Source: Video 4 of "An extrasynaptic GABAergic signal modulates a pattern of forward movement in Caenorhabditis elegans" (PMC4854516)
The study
The authors ask how the GABAergic RME head motor neurons take part in head bending during forward movement, using cell ablation, mutants, calcium imaging and optogenetics.

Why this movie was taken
It is a representative recording of calcium signals together with head movement. A transgenic worm expressing the calcium sensor GCaMP3 in GABAergic neurons (Punc-25 promoter; brighter when calcium rises) is held in a microfluidic device that leaves the head able to bend dorsally and ventrally. Single panel in false colour, dark blue apparently being lowest intensity (no colour scale shown). Yellow labelled circles mark the cell bodies of RMED and RMEV, where the signal is measured; each neuron also sends processes to the opposite side, and these run side by side. Ventral is to the right and anterior towards the upper-right corner. The methods give time-lapse imaging at 5 Hz with a 40x objective; the movie has no clock or scale bar, and its playback speed is not stated.

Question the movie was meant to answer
What do calcium signals in RMED and RMEV do while the head moves, and is there any relation between them and head position?

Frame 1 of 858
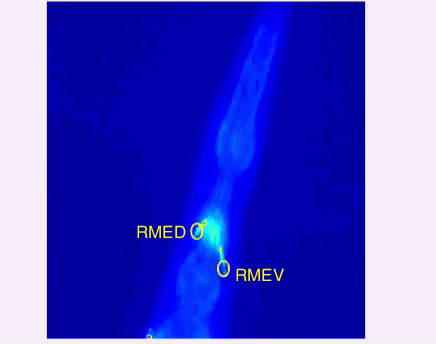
The RME neurons are four GABAergic motor neurons whose cell bodies surround the nerve ring, the head's main neuropil, and which synapse onto head muscles. Two are followed here, RMED dorsally and RMEV ventrally, each sending processes to the opposite side. Head bending depends on dorsal and ventral muscles contracting in alternation. From other work, each cell relaxes muscle opposite its own cell body, RMED acting on ventral and RMEV on dorsal muscle, and worms lacking RME swing their heads too far (PMC6062986), so the neurons probably limit bend amplitude. The recording asks whether each cell's calcium, reported by GCaMP3, follows head position.

At the start the head is nearly straight, so neither side is clearly bent. The pharynx shows faintly as an anterior bulb, a narrow isthmus and a posterior bulb. The strongest broad signal surrounds the isthmus, where the nerve ring lies, and probably comes from bundled RME processes, including those of RMEL and RMER. Small hot spots sit beside RMED and ahead of RMEV. From other work, RME synaptic boutons lie at the far end of the ring process (PMC5083064), so the spot beside each cell may belong partly to the opposite neuron. Signal inside a marked cell body is the safer sign of that cell's own activity, and both are dim now. GCaMP3 brightness also depends on expression and focus, so changes within each cell as the head bends will be the evidence.

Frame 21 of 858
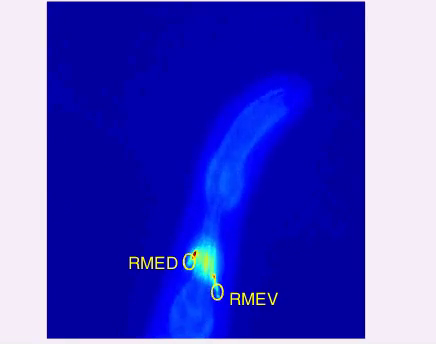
The worm has begun a ventral head bend, presumably because ventral head muscles are contracting while dorsal ones relax. The head first straightens slightly, then the snout turns ventrally, most of the curvature developing in the second half of the interval, while the animal also slips backward in the device.

GCaMP3 signal rises late, as the bend deepens. The nerve ring and the hot spot beside RMED brighten most obviously, but RMED's marked cell body gains only a little, and RMEV's, dim at the start, begins to fill slightly. The nearby pharynx does not brighten comparably, which makes a simple overall brightness change unlikely, though a local focus shift remains possible.

RME calcium therefore rises with ventral bending, but the cell responsible is open. The spot beside RMED could be RMED's own process, or the far end of RMEV's process reaching the dorsal side. One bend shows only coincidence; the cell bodies during deeper bends, and a dorsal bend, should tell the two apart.

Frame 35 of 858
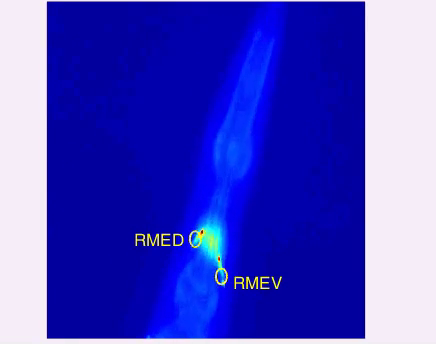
The worm holds its ventral bend, then releases it: the head begins to unbend and swings quickly to nearly straight, without a clear dorsal bend, while the body slides forward. Relaxing ventral muscle, dorsal contraction or both could drive this.

In the nerve ring and the spot beside RMED, GCaMP3 signal keeps climbing while the bend is held and peaks as unbending begins. It falls as the head straightens, with the spot still large just after the swing and smaller by the end. RMEV's cell body and the streak ahead of it brighten with the same timing; RMEV's cell body about doubles in displayed brightness. RMED's rises by less, and part of that rise is probably the adjoining hot spot. Focus may contribute, though the pharynx stays steady.

The fall on straightening strengthens the link between RME calcium and ventral bending. Both cells may be active, but RMEV shows the larger change in its own cell body. Peak signal follows peak curvature, so these neurons could be helping to end the bend, reporting posture, or merely appearing late because GCaMP3 is slow. A dorsal bend is still needed.

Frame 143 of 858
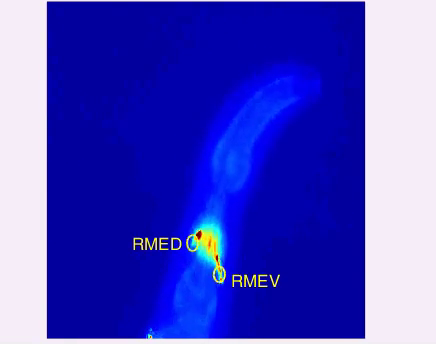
The worm pauses with its head nearly straight, then makes a second ventral bend, and RMEV calcium rises with it. During the pause, GCaMP3 signal drops quickly and stays low in both cells and in the nerve ring, while the body later slips backward. As ventral curvature begins, the signal is still low; only when the bend is deep do the ring and the spot beside RMED become intense, while the pharynx stays steady.

The cell bodies now differ. The streak ahead of RMEV lengthens into RMEV's cell body, which brightens strongly, whereas RMED's marked cell body stays near its resting level although the spot beside it is intense. That spot is therefore probably the far end of RMEV's process, on the dorsal side, rather than activity in RMED.

The quiet onset, with the rise about ten frames behind the bend, suggests that RMEV follows the bend rather than starting it, although sensor delay could hide an earlier rise. The rise also begins as the body stops slipping backward and moves forward. From other work, RME calcium falls during backward movement (PMC6062986), so direction of travel is a second possible influence. Because RMEV's output goes to dorsal muscle, its GABA could keep that side relaxed during the ventral bend.

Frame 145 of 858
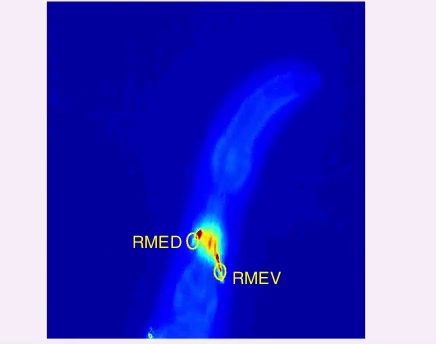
The worm holds its second ventral bend over these two frames, and RMEV calcium is still rising. The head's curvature barely changes and the nerve ring remains bright, but the intense streak now reaches into RMEV's marked cell body, whose displayed signal grows by about a third. RMED's cell body stays near rest, although the spot beside it is at the top of the intensity range, where a further rise could go unseen.

A rise inside RMEV while the posture is held fits continued calcium entry, or the sensor catching up with entry that began earlier; so short an interval cannot separate them. RMED's neighbouring process is an unlikely source, because its own cell body is not brightening. A slight shift of tissue inside the circle could exaggerate the change. Release of this bend will be the more informative test.

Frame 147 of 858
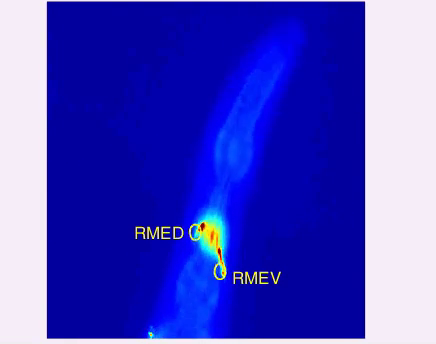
The worm abruptly begins to release its second ventral bend, losing about half of the curvature within two frames, again without a dorsal bend. Ventral muscle has probably relaxed, with or without dorsal contraction, and the nerve ring region shifts forward as the head extends.

GCaMP3 signal falls much less than curvature does: the spot beside RMED shrinks a little, while the nerve ring and the streak ahead of RMEV remain strong. Calcium clearance and GCaMP3 decay probably lag the movement, as after the first release. The persistence also argues against the brightness being merely an effect of bent geometry.

The streak still runs as far back as RMEV's cell body but lies along the edge of the circle, which has lagged behind the moving tissue. The apparent drop inside the circle is therefore a placement effect, and RMEV remains active. RMED's cell body is still dim. High RMEV calcium just before release fits a part in ending the bend, perhaps through other neurons since its own output is to dorsal muscle, but does not show that it caused it.

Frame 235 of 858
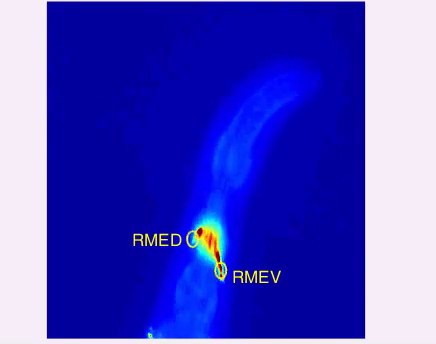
The worm rests with its head straight, leaning very slightly dorsally at one point, then makes a third ventral bend, and RMEV calcium again falls and rises with it. GCaMP3 signal drops soon after the last release and stays low in both cells and the ring. The small dorsal lean brings no clear rise in RMED. Signal is barely higher as ventral curvature begins. As the bend deepens, the spot beside RMED, the ring and the streak ahead of RMEV all become intense, while the pharynx stays steady.

The streak now passes right through RMEV's cell body at near-maximal intensity, while RMED's cell body stays close to rest. This is the clearest separation so far: RMEV is the cell recruited by ventral bends, and its process probably supplies the spot on the dorsal side.

RMEV's rise again trails the bend by about ten frames, and the last part continues although the bend has stopped deepening and slightly eased. Brightness therefore follows the bend's history rather than its instantaneous angle, either because drive to RMEV is sustained or because GCaMP3 responds slowly. The rise also accompanies a forward slide after a backward slip, so direction of travel may add to it.

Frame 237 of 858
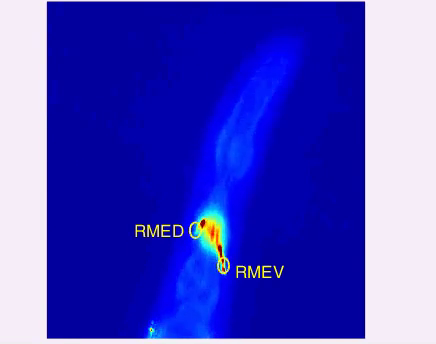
The worm abruptly ends its third ventral bend: about half of the curvature is gone within two frames, leaving a slight ventral curve, again without a dorsal bend, while the nerve ring region shifts forward. Ventral muscle has probably relaxed suddenly. The swings stop near straight, so elastic recoil of the pressurised body and cuticle could do much of the work with little dorsal contraction.

GCaMP3 signal hardly changes: the nerve ring and the spot beside RMED stay bright, and RMEV's cell body remains near the top of the range. The circle has followed the tissue this time, so a shift of tissue into it is not the explanation. RMED's cell body is still near rest.

Calcium signal again outlasts posture. All three releases have now come while RMEV signal was high or near its peak. RMEV's synapses are on dorsal muscle, so direct relaxation of the ventral muscle is not the obvious route; an inhibitory effect on the neurons driving the bend is possible, but RMEV could equally be reporting a bend that other neurons terminate.

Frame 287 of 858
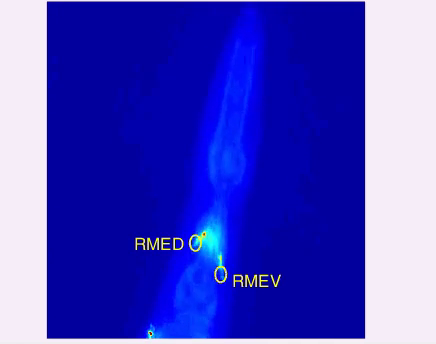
RMEV calcium returns to baseline once ventral bending ends, and it stays low through a shallow ventral turn, so its response probably needs a deeper or longer bend. The worm holds its head straight for most of the interval, slipping forward and then backward. It then turns its snout slightly ventrally and swings it a little past straight to the dorsal side.

GCaMP3 signal fades within about ten frames of the release in the ring, at the spot beside RMED and in RMEV's cell body, while RMED's cell body simply stays at rest. The spot ahead of RMEV remains intense slightly longer, as expected if RMEV, the active cell, still holds some calcium in the process near its cell body. During the shallow turn there is no clear rise in either cell.

The final dorsal lean is as slight as the one before the third bend and again brings no clear RMED signal. So small and brief a lean is a weak test, given the sensor's delay.

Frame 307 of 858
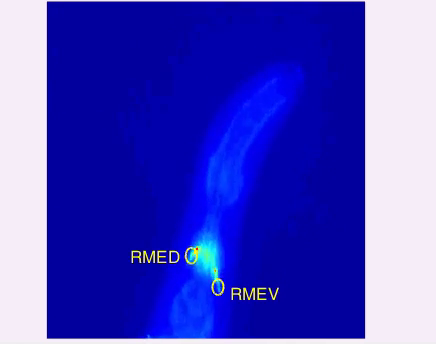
The worm starts a fourth ventral bend, and RME calcium is only beginning to rise with it. The slight dorsal lean is lost first; the snout makes a small ventral turn, partly opens, then bends ventrally in earnest late in the interval, as the animal slips backward, probably because ventral head muscles are contracting more strongly than dorsal ones.

GCaMP3 signal stays near baseline while the bend is shallow. By the end, the nerve ring is modestly brighter and the streak ahead of RMEV slightly more intense, while both cell bodies and the pharynx remain near their resting levels. This is well below the earlier deep bends, which again suggests that the neurons follow bending rather than start it, although sensor delay could hide an earlier rise.

Neither cell showed a delayed rise after the dorsal lean, which was probably too small to recruit RMED.

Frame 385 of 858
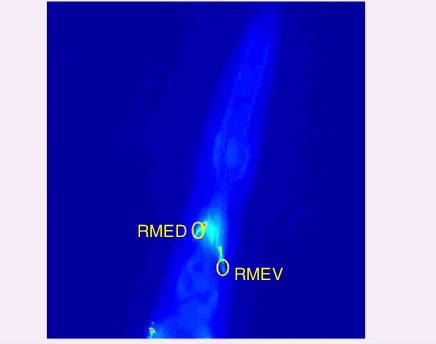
The worm briefly deepens its fourth ventral bend, releases it abruptly and then keeps its head nearly straight, while RME calcium makes a small, short rise and settles back to baseline. The head straightens within a few frames of reaching full curvature as the animal slides forward, probably because ventral muscle relaxes, and only slight snout movements follow. The forward slide also carries a bright spot into view behind the pharynx, probably gut autofluorescence, so its appearance is not evidence of a cell becoming active.

At the turning point, GCaMP3 signal brightens in the nerve ring and in the spots beside RMED and ahead of RMEV, and RMEV's cell body rises a little, well short of the third bend. It then eases down and stays low, with no delayed surge.

At its deepest this bend was nearly as curved as the third but was held for much less time. Its weak signal therefore suggests that the response builds with time spent bent as well as with depth, or that a slow sensor misses a brief event. The release also came without a strong RMEV signal, so high RMEV calcium may not be required to end a bend.

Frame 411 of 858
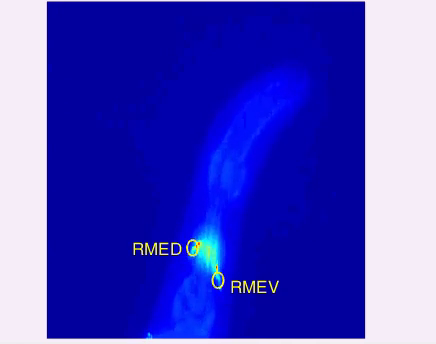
The worm makes a fifth ventral bend, and RME calcium begins to rise again as the bend deepens. The head first stays nearly straight, with a brief ventral flick, while the animal starts slipping backward. The snout then turns ventrally, most of the curvature developing late in the interval, presumably as ventral head muscles contract more strongly than dorsal ones.

GCaMP3 signal stays low through the backward slip. The nerve ring and the streak ahead of RMEV brighten clearly only at the end, once the bend is deep, and RMEV's cell body starts to rise, while the pharynx stays steady. The rise comes just as the backward slip turns into a forward slide. From other work, RME calcium falls during backward movement (PMC6062986), so the change of direction and the deepening bend may both contribute; the bend's start and the signal's rise are again about ten frames apart or less.

The repeated involvement of RMEV's cell body fits its recruitment by ventral bends. RMED's circle rises slightly too, next to the brightening spot at its edge, so weak activity there cannot be excluded.

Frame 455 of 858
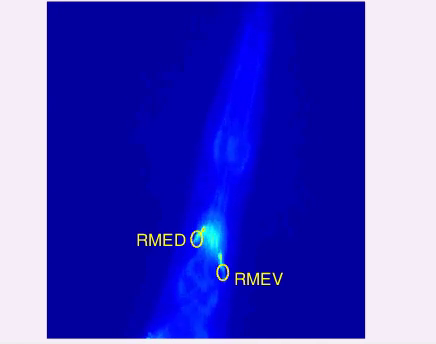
The worm completes its fifth ventral bend, and RMEV calcium peaks as that bend begins to release. The snout first turns slightly further ventrally, probably through stronger ventral muscle contraction, and holds, while GCaMP3 signal climbs. As the head starts to open, RMEV's cell body, the streak ahead of it, the nerve ring and the spot beside RMED all reach their maximum; the head then straightens within a few frames and the animal slides forward. Signal is already lower just after straightening and then eases down slowly.

RMED's cell body behaves differently: its slight rise is over before that peak, and it is close to rest while the spot beside it is brightest. This again points to RMEV's process as the source of that dorsal spot, and to RMEV as the cell engaged by ventral bends.

As in the first bend, peak signal follows peak curvature. That order fits a feedback that builds up and helps end the bend, but sensor delay could produce it too. The head ends marginally more dorsal, without a real dorsal bend and without any RMED rise.

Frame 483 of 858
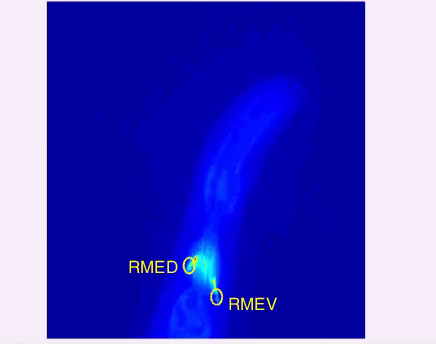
The worm makes a sixth ventral bend, and RME calcium has hardly begun to respond. After a brief return to straight, the snout turns slightly ventrally and holds that shallow angle as the animal slips backward. Most of the curvature then develops abruptly at the end, presumably as ventral head muscles contract more strongly than dorsal ones.

GCaMP3 signal in the nerve ring, at the spot beside RMED and in the streak ahead of RMEV is only slightly above rest by the end, in both marked cell bodies as well, and the pharynx stays steady. The shallow turn therefore brings no strong response.

This matches the quiet onsets of the earlier bends: curvature is established first and calcium comes later. The changes are too small to say whether one cell leads the other.

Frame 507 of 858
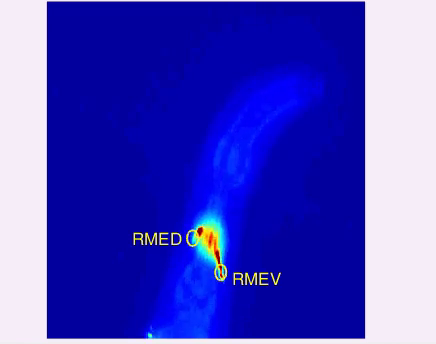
RMEV calcium climbs to a strong, sustained level as the worm deepens and then holds its sixth ventral bend. The snout turns further ventrally early on, after which curvature changes little, so ventral head muscles are probably staying contracted.

The spot beside RMED, the nerve ring, the streak ahead of RMEV and RMEV's cell body all rise together, within a few frames of one another, and by the end the streak fills RMEV's cell body. RMED's cell body stays near rest throughout. GCaMP3 signal keeps rising during the hold while the pharynx stays steady, so calcium is accumulating under continued drive or the sensor is catching up.

The shared timing is what one active neuron would produce: RMEV's cell body, its process through the ring and its far end beside RMED brightening as a unit.

The animal slides forward throughout this rise, bringing a bright spot, probably gut autofluorescence, into view at the rear. As in the earlier bends, bending and forward sliding come together, so this rise alone cannot separate them.

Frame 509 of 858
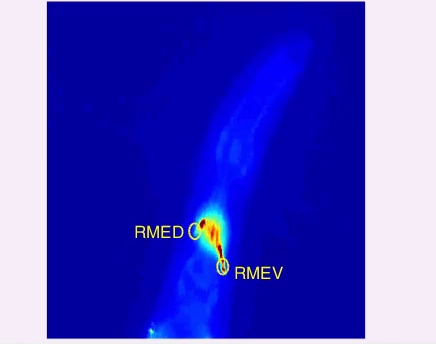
The worm abruptly starts to release its sixth ventral bend while RMEV calcium is high. Around 40 percent of the curvature is lost within two frames, leaving a moderate ventral curve. Ventral muscle has probably relaxed quickly, with elastic recoil helping, though some dorsal contraction cannot be excluded. The nerve ring moves forward with the head.

GCaMP3 signal barely follows this sudden movement: the ring, the spot beside RMED and the streak filling RMEV's cell body all stay intense, while RMED's cell body remains near rest. As at the second and third releases, brightness outlasts posture, as expected if calcium clearance and sensor decay are slower than the swing.

This release followed a sustained hold with rising RMEV signal, which fits feedback that builds up until it helps end the bend. RMEV could still be reporting a bend that other neurons terminate.

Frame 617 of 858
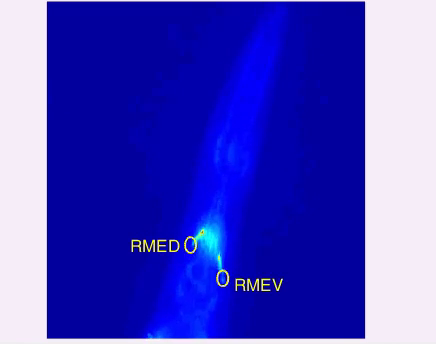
The worm finishes straightening after its sixth ventral bend, and calcium in RMEV falls back to a low resting level, showing that the cell does not stay active once the bend is gone. GCaMP3 signal drops over roughly ten frames in the nerve ring, at the spot beside RMED and in RMEV's cell body. All then stay low while the head remains nearly straight, so the persistence just after release was probably clearance and sensor decay rather than continued drive.

During the long rest the ring, RMED's cell body and the pharynx all dim slowly below their earlier resting levels, although posture hardly changes. A slow change of focus or head roll is more likely than a fall in calcium, and it means absolute brightness should not be compared across this interval.

Late in the interval the animal slips backward with no rise in either cell. With no dorsal bend so far, RMED, which stayed near rest in the ventral bends, has not had a fair test.

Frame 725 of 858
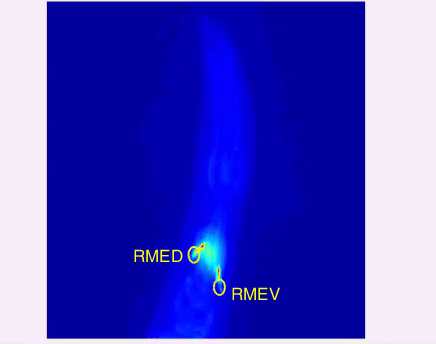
RMED calcium now rises strongly during a clear dorsal bend, the direction missing from the notes so far, while RMEV's cell body stays dark. The worm slips backward with its head straight and signal low. It then turns its snout toward RMED's side, presumably through dorsal muscle contraction, straightens while sliding forward, rests and bends dorsally again.

During the first bend, GCaMP3 signal in RMED's cell body climbs from near background to the top of the range, about ten frames behind the movement, in continuity with the spot beside it. The nerve ring and the streak ahead of RMEV brighten too, but that streak stops at the edge of RMEV's circle, as expected of RMED's process ending on the ventral side. The pharynx stays steady. As the head straightens all of this fades. In the second bend RMED's cell body has only begun to brighten, probably because the bend started recently.

This is the reversal that ventral bends lacked: they filled RMEV's cell body and left RMED's near rest. Each neuron therefore appears active when the head bends toward its own side, while the mixed processes brighten either way. From other work, RMED's output goes to ventral muscle (PMC6062986), so its GABA could keep that side relaxed during the dorsal bend. The slow shift of focus during the preceding rest is a caution, but it does not explain rises tied to each bend.

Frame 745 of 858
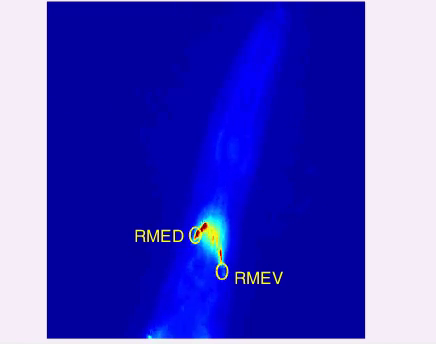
The worm holds and then releases its second dorsal bend, and RMED calcium climbs to a strong level during the hold. Curvature changes little at first, presumably because dorsal head muscles stay contracted, while GCaMP3 signal rises quickly in RMED's cell body, the spot beside it, the nerve ring and the streak ahead of RMEV, then stays high as the pharynx remains steady. The modest signal seen earlier was therefore an early stage of the response. The head then opens to nearly straight over the last few frames as the animal slides forward, without a clear ventral bend.

RMED's signal fills its marked cell body to the top of the range, whereas RMEV's cell body stays at rest, with the streak stopping at its edge. The second dorsal bend thus repeats the first: RMED is recruited, and its process supplies the ventral streak.

RMED signal is still high when the head opens, mirroring RMEV at the ventral releases. From other work, RME and cholinergic SMD neurons inhibit bending extrasynaptically through feedback between them (PMC6062986); such feedback could limit the bend that recruited RMED, but SMD is not imaged here.

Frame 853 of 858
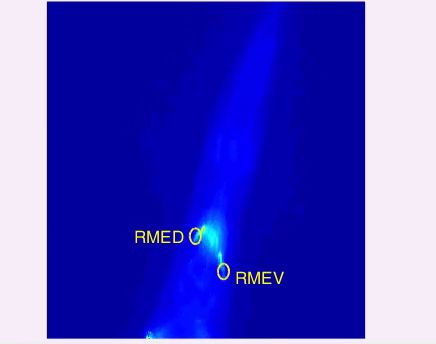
RMED calcium falls back to rest after the dorsal bend ends and stays low while the head remains nearly straight, so the cell again needs a substantial bend to be strongly active. GCaMP3 signal has dropped in RMED's cell body, in the nerve ring and in the streak ahead of RMEV within about twenty frames of release. The faint pharynx stays much the same, which fits calcium clearance and sensor decay better than a general dimming.

The worm then slips backward, makes two shallow ventral turns, straightens and slides forward, all without a clear rise in either cell. The forward slide with a straight head and no signal shows that forward movement alone is not enough; a substantial bend is also needed.

The streak ahead of RMEV fades along with RMED's cell body, as expected if it was RMED's process, while RMEV's cell body never brightened. That supports alternation between the two cells, although shallow ventral turns are too weak to re-test RMEV.

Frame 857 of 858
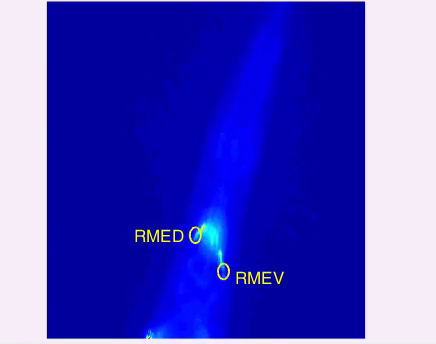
RMED and RMEV stay at rest as the recording ends, while the worm moves its snout slightly toward the ventral side over these few frames. The nerve ring barely moves, so ventral head muscles have probably gained a little tone over dorsal ones. The shift is still too small to call a bend.

GCaMP3 signal in either cell body, in the ring and at the weak remnant ahead of RMEV shows no clear rise, which fits the quiet onsets of earlier bends. The sensor's delay means so short a window cannot rule out a response about to begin.

Across the recording, RME calcium is low near straight and rises as bends become deep. The cell bodies show a side preference: RMEV's fills during ventral bends and RMED's during dorsal ones, while their intermingled processes brighten in both. That fits paired neurons recruited in alternation by bends toward their own side, but does not show that their GABA limited or ended these bends.

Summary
RME neurons release GABA that, from other work, keeps head bends from becoming too large, with RMED acting on ventral and RMEV on dorsal muscle (PMC6062986). Head muscles bend the snout, and cholinergic SMD neurons, not imaged here, probably help drive both the bend and RME. GCaMP3 shows low RME calcium at rest with the head straight (frame 1).

The worm makes six substantial ventral bends (roughly frames 13-31, 125-149, 205-239, 303-315, 403-427 and 479-511) and two dorsal bends (641-659 and 719-743). In each, the nerve ring and the spots beside both cells brighten as the bend deepens, then dim after straightening. The cell bodies differ: RMEV's fills in ventral bends while RMED's changes little (143-145, 235, 423, 507), and RMED's fills in dorsal bends while RMEV's stays at rest (665, 737-745). The first and fourth ventral bends separate the cells poorly, because RMEV's rise is small. Shallow turns near 279 and 789-819 bring little or none. Every ventral release is abrupt, and calcium signal falls later.

The spot beside RMED is misleading: during ventral bends it probably belongs to RMEV's process. Without a clock, durations in seconds are uncertain.

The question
The movie answers it: RME calcium is related to head bending, and each cell prefers a side. RMEV's cell body rises from about a quarter of the display range to nearly its top in the longest ventral bends, and RMED's does the same in both dorsal bends. The clear cell-body rises trail the head by about ten frames and persist just after it swings back, so signal follows recent bending rather than instantaneous angle.

Limits are few dorsal bends, all late in the recording and after a slow focus drift, a display that saturates, and sensor delay. Video 5 of the same study supports the RMED result in another animal: RMED's cell body is bright when the head turns dorsally and dim when it turns back, while the process bundle stays bright in both phases. Correlation cannot show that GABA limits bending.

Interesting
1. Each neuron is active when the head bends toward its own side, yet its synapses are on the opposite muscle. Its GABA may keep the stretched side relaxed, while bend limitation could come through the extrasynaptic RME-SMD feedback described in other work (PMC6062986). A proposed reflex in which stretch on the side opposite the bend activates RME there (PMC6062986) would predict the reverse pattern. Fairly sure of the pattern, unsure of the mechanism. Test with GCaMP in one RME cell, alongside SMD and muscle calcium.

2. Response seems to build with time spent bent: the fourth ventral bend was nearly as deep as the third but lasted about 8 frames at half depth rather than 24, and RMEV rose far less. Moderately sure; a slow sensor would give the same result. Test with a faster indicator and imposed bends of fixed depth and varied duration.

3. All eight rises begin close to when backward slipping turns into forward sliding. From other work, RME calcium falls during backward movement (PMC6062986), so direction may gate the response while the bend chooses the cell. A forward slide with a straight head gave no rise (817-853), so forward movement alone is not enough. Low to moderate confidence. Test by bending the head in worms held during commanded forward or backward states.

4. Ventral bends build over many frames but lose about half their curvature within two to four, often with RMEV signal high (145-147, 235-237, 507-509). Accumulated inhibition might trigger release, though elastic recoil or other neurons could do so, and the fourth release came with little signal. Confident of the pattern, unsure of the cause. Test by silencing RME optogenetically mid-bend and measuring hold time.

